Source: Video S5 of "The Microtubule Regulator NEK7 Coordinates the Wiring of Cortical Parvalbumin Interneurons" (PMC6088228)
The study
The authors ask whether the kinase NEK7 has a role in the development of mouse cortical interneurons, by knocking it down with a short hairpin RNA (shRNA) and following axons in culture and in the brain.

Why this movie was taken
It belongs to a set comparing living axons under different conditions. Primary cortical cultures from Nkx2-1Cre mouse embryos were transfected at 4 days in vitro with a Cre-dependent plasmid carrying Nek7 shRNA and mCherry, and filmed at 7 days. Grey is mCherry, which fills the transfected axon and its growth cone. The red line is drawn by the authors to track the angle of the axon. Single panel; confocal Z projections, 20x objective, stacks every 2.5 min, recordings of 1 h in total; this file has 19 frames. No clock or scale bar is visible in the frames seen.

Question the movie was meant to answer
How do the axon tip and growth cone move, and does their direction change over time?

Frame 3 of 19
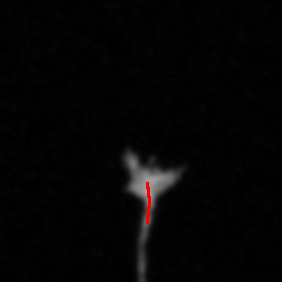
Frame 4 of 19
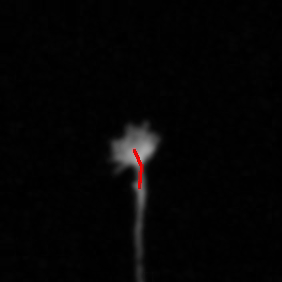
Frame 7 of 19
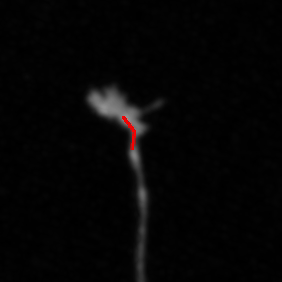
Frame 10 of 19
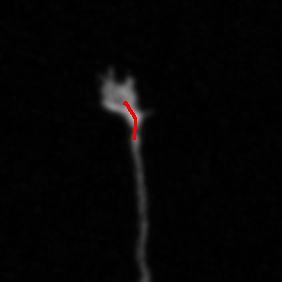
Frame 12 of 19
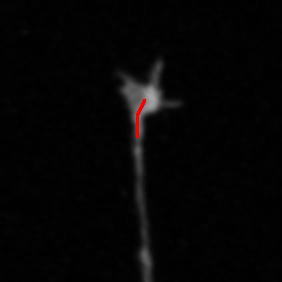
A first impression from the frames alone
Shaft swellings and the later side protrusion recur where the growth cone had paused. Frames: the neck hardly moves between frames 2 and 3, and again between frames 4 and 5. A shaft swelling sits close to the first pause level in frames 5-7 and fades around frame 10. A swelling or kink is there again in frames 14-15, the broad side protrusion of frame 16 emerges there, and a kink or swelling remains in frames 17-19. A second swelling in frames 14-18 lies close to the second pause level. Small spikes at frame 17 and the ragged stalk at frame 19 lie near the long stall of frames 10-16. Earlier notes treated the swellings as transient and the sprouting as isolated. Established: cortical axons can form branches at sites where the growth cone paused. Inference: each pause may leave a lasting adhesion or cytoskeletal patch that traps cytoplasm and can restart protrusion. Positions are judged by eye in one axon, and a beaded shaft offers chances for coincidental matches.

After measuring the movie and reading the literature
Axon bulges near earlier growth cone pauses
In one growing interneuron axon, a spot on the shaft near where the tip had briefly paused swelled, faded, swelled again and put out a short-lived side flap, but across three axons the match between such spots and pauses is not clearly better than chance, and the general link is already known.

A growing axon stops and starts. The first reader proposed that each stop leaves a mark that later swells or sprouts. The test that matters most, markers of adhesion and actin in many registered axons, cannot be run on these movies. The test I could run does not settle it: 6 of 7 persistent shaft sites in three axons lie near a pause with width-based necks, 5 of 7 with the authors' line vertex, and chance alone expects 4.0.

What is seen? The movie matches Figure 3C, Nek7 shRNA. Pauses in frames 2-3 and 4-5 appear under three neck definitions but not with a tracker that includes the stalk. One shaft level, y about 194, is 1.5-1.95 times its flanks in frames 5-7, weak (0.97-1.30) in 8-13, and 1.3-2.5 in 14-19, with a broad flap in frame 16. It is the most recurrent swelling level in this axon, 9 of 15 frames at or above 1.4 against a median of 6% per level. The second site is poor: peaks at 150-160 in frames 11-13, then 163-167 in frames 14-18. Both sites lie distal to the paused neck, under the former cone base. Swellings and spikes at y=240-262 match no recorded pause.

The correlation tests are mixed. Unshifted, width-based matches are no better than chance (p=0.28-0.58). With an offset scan the main movie gives p=0.04-0.09, control and rescue alone 0.09-0.54, and the pooled test 0.001-0.003 with width necks but 0.195 with the vertex.

The control movie gives the clearest picture: two knobs with filopodia form at the base of the stalled cone and stay when it moves on. The rescue axon stalls for long yet leaves only weak beads. With one axon per condition nothing can be said about rates, but the behaviour is not unique to knockdown.

My reading: remnants of the cone base that stay active, about 50% for the first site and the control knobs, 25% for the second site. Coincidence, or a dish feature that both slows the cone and holds the shaft, remains open. That pauses cause the swellings, and by adhesion or cytoskeletal trapping, is untested; only soluble mCherry was imaged.

The source paper does not report it. A review I opened already states that pause points hold growth cone remnants that act as branch precursors, citing Szebenyi 1998, which I could not open. Lamellipodial branches are known to collapse early, which fits the brief flap. What remains is one interneuron example of known biology.

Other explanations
1. Coincidence in a beaded shaft: about 35% for site A's match to a pause, about 60% for site B. For: 4.0 of 7 matches expected by chance, about 30 peaks per movie. Against: it explains the match but not why one level recurs in 9 of 15 frames.
2. Moving cargo, cytoplasm packets or actin waves: about 25% as a contributor. For: site B's peaks shift from 150 to 167 between frames 13 and 14; single-frame swellings occur. Against: the control knobs stay fixed. The 2.5 min interval cannot follow fast cargo.
3. A substrate feature that both slows the cone and holds the shaft: about 20%, not separable because the background is blank and there is no brightfield.
4. Artefact: the red line hides the neck and taper can look like a bead in frames 4-5. It cannot account for frames 7 and 14-19 at site A, which are clear of the line.
5. Nek7 knockdown effect: under 5% on this evidence; similar knobs occur in the one control axon, though one axon per condition cannot compare rates.

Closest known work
Nearest opened: PMC8440873, review: 'These paused points contain remnants of growth cone components, which act as precursors for axon branching sites', citing Szebenyi et al. 1998. Same: pause, remnant on the shaft, later protrusion. Left as new: only an interneuron example, with a swelling that faded and returned within about 35 min and made a transient flap, no lasting branch, in one axon. PMC8714070 (opened): branches from lamellipodia soon collapse, those from filopodia persist (hippocampal neurons); same as the brief flap, but no pause-site analysis in the passages returned. PMC6793021 (Szebenyi 1998), PMC4063290 (Kalil and Dent) and PMC6762708 (Szebenyi 2001): tried, not in the open collection, so known only through citation. PMC6168249 (abstract only): actin blobs stall where dendrite branches emerge; dendrites, not pause sites.

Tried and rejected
Lower-edge neck tracking at width 13-15 took tail swellings for neck and was replaced by thresholds 16-24 and the red-line vertex. Zero-offset coincidence of neck and swelling: rejected for width necks. Cone centroid as pause marker: short range or r=-0.68 in main. Site counting in 3 axons: no clear excess over chance. Nek7-specific effect: not supported by the control. Registration on substrate: not possible. Frame 17 spikes and the ragged stalk of frame 19 near the long stall: seen by eye only, next to the cone, no separate test.

